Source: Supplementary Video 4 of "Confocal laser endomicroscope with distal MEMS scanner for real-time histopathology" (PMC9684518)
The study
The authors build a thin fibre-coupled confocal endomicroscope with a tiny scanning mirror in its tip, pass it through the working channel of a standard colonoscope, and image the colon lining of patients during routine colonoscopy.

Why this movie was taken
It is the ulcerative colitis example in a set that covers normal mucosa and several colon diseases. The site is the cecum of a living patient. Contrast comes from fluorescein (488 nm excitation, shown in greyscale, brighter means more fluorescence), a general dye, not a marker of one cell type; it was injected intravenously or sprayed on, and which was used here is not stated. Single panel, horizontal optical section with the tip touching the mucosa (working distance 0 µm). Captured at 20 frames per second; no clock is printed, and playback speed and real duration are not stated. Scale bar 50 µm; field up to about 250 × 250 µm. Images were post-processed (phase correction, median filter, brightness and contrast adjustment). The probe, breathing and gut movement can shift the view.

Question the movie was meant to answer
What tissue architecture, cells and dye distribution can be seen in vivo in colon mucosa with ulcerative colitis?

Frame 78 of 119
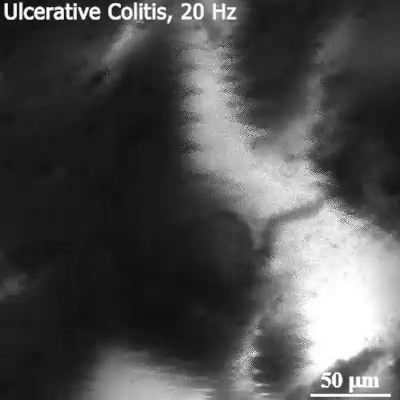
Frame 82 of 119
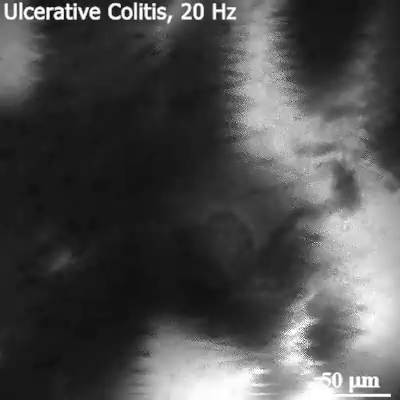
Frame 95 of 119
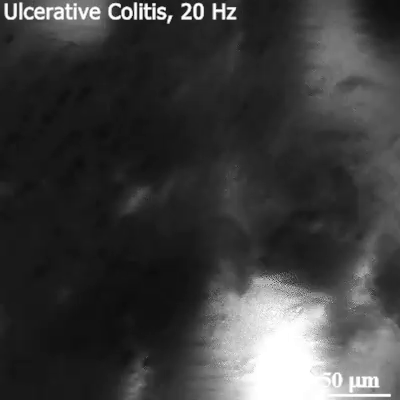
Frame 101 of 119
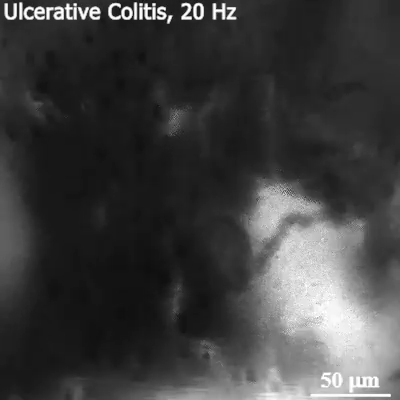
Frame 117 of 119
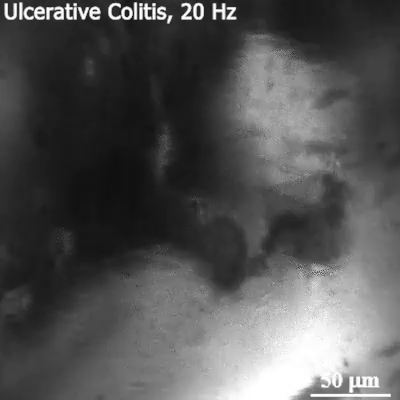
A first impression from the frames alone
Small dye-bright points, some around a dark cell-sized centre, persist in otherwise dye-poor epithelium-like sheet. Several isolated bright flecks travel with the sheet. One can be followed from about frame 78 to 108 and another from about frame 95 to the end, so they belong to tissue or adherent material, not to the tip. At least two (entering near frame 101 on the upper margin and near frame 105 below) look like a bright irregular halo around a dark body roughly 8-12 µm across. The notes call them flecks and a speckled strand and do not explain them. Local dye collecting around a single cell is what a focal barrier gap at a shedding cell, or dye beside a goblet cell or transmigrating leukocyte, would give; focal gaps and fluorescein leakage are known in inflamed gut from other endomicroscopy work. Shed cells with a dye-stained mucus coat are an equally simple explanation. Focal leakage is a guess; the halo and dark centre are seen but near the limit of sharpness.

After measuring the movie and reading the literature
Bright dye flecks in inflamed colon lining
In one patient with ulcerative colitis, three tracked dye-bright spots ride with the dim colon lining and two others look like rings in some frames; scraps of the dye-filled tissue below would explain them, and whether any is a leak could not be tested.

The tests that would show a leak, a depth series, a known dye route, a long still recording and matched biopsy, cannot be run on this movie. What follows is about form and motion only, in one patient.

The dim area of the second half is dotted with dark bodies and edged by bright bands. In the authors' labelled images such dim tissue is epithelium, bright ovals are crypt lumens and bright mesh is lamina propria. Reading the late sheet this way is inference.

Three of three tracked flecks move with neighbouring dark bodies, with median errors of one to two pixels per step. The faint one tracks poorly in y, and net differences of 6-12 µm leave room for slight slip. They belong to tissue or to something stuck to it. Two others look hollow, about 8-15 µm across. Against equal-sized windows elsewhere in the sheet, one stands out in 2 of 9 frames and the other in 5 of 11. Simulated scanning of moving blobs, discs or speck clusters makes no rings, and movement erases true ones. The second ring fits that, fading at faster steps. The first does not, being clearest at fast steps, so its coming and going is unexplained.

The leak reading is untested. No plume is seen. The second fleck shows no steady rise; the faint one brightens, but while crossing the field, so light and focus may do it. The paper does not say whether this dye was injected or sprayed, and the site was first rinsed with acetic acid. Normal crypt lumens are bright too.

A plainer source lies earlier in the movie. In frames 13-16 the lamina propria frays into bright scraps and strands within dark epithelium, and isolated rings meeting the same criteria occur there: six in frame 14, five in frame 16. Such rings were rare in three normal frames (0, 1 and 1), which weighs against calling them ordinary lamina propria in general. No late fleck was seen joining such tissue. I put scraps of lamina propria at about 50%; shedding or leak sites, leukocytes and adherent debris share most of the rest.

Figure 4h shows the early frames and marks inflammatory cells among similar bright scraps; the text describes dye extruding from epithelium. I found no mention of the late flecks; Fig. S1 could not be opened. Leakage at single shedding cells is already scored in ileum (PMC8211682). What would be new is two unproven candidates in cecum. A still, depth-stepped recording after injected dye would decide.

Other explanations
A. Focal leak or gap at a shedding cell (about 17%). FOR: size, rim of dye, inflamed gut, known endomicroscopy sign. AGAINST: no plume seen; the second fleck shows no steady rise, and the strand fleck rises only from 1.2 to 1.7 with fluctuation. The faint fleck does rise (0.54 to 1.14), which a leak would predict, but it and the strand fleck's raw level rise while moving across the field, so position, light and focus are confounded. Under 2 s is too short; injected or sprayed dye not stated. The 5% acetic acid rinse might itself injure the surface (inference). B. Leukocyte within epithelium with dye round it (about 13%): fits size and disease; no marker, no independent movement seen. C. Dye-coated shed cell or mucus stuck to the surface (about 13%): site was rinsed and irrigated, but joint motion fits adherent debris equally, and the net slip of 6-12 µm leaves room for it. D. Filled epithelial or goblet cell cut off-centre (about 4%): the Crohn's bodies are filled, not hollow. E. Scan, motion or filter artefact alone (about 3%): simulations make no rings, though R1's alternation is not reproduced by them.

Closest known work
Nearest opened: PMC8211682 (passages): Watson grade II in terminal ileum, single-cell shedding leaving a gap with fluorescein leakage; same proposed event, but defined scoring and ileum; in colon it scores only crypt-lumen brightness. Left as new: only the unproven possibility of en face ring-shaped sites in cecal epithelium, 2 candidates in one patient. PMC9684518 (source, opened): same movie, general dye extrusion and inflammatory cells, not these flecks. PMC8966729 (opened, passages): IV fluorescein plumes, dye between cells and microerosions in children's small bowel; route known. PMC3975275 (opened, passages): UC colon, dye in crypt lumen as leak sign; says endomicroscopy cannot reliably identify neutrophils or lymphocytes. PMC10093200 (opened, passages): review of gap and leak scores in IBD. PMC4441880, PMC9027054 (listing only): shedding can leave transient gaps. PMC3388727 could not be opened.

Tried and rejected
Fleck density UC against normal: does not separate them and hits lamina propria edges. Free template tracking of rings drifted; replaced by sheet-guided tracking, whose R2 positions before 105 are wrong and unused. First null compared ring windows with single null sites, unfair because the rings were searched over a window; replaced by window-matched nulls. Motion as the source of rings: not supported by simulations with constant velocity and published frequencies; the same model fails to explain why R1 is closed at fast steps. Brightening as a leak test: confounded. Motion-compensated averaging of rings was not made; cores are lost in many frames. Fig. S1 could not be opened.

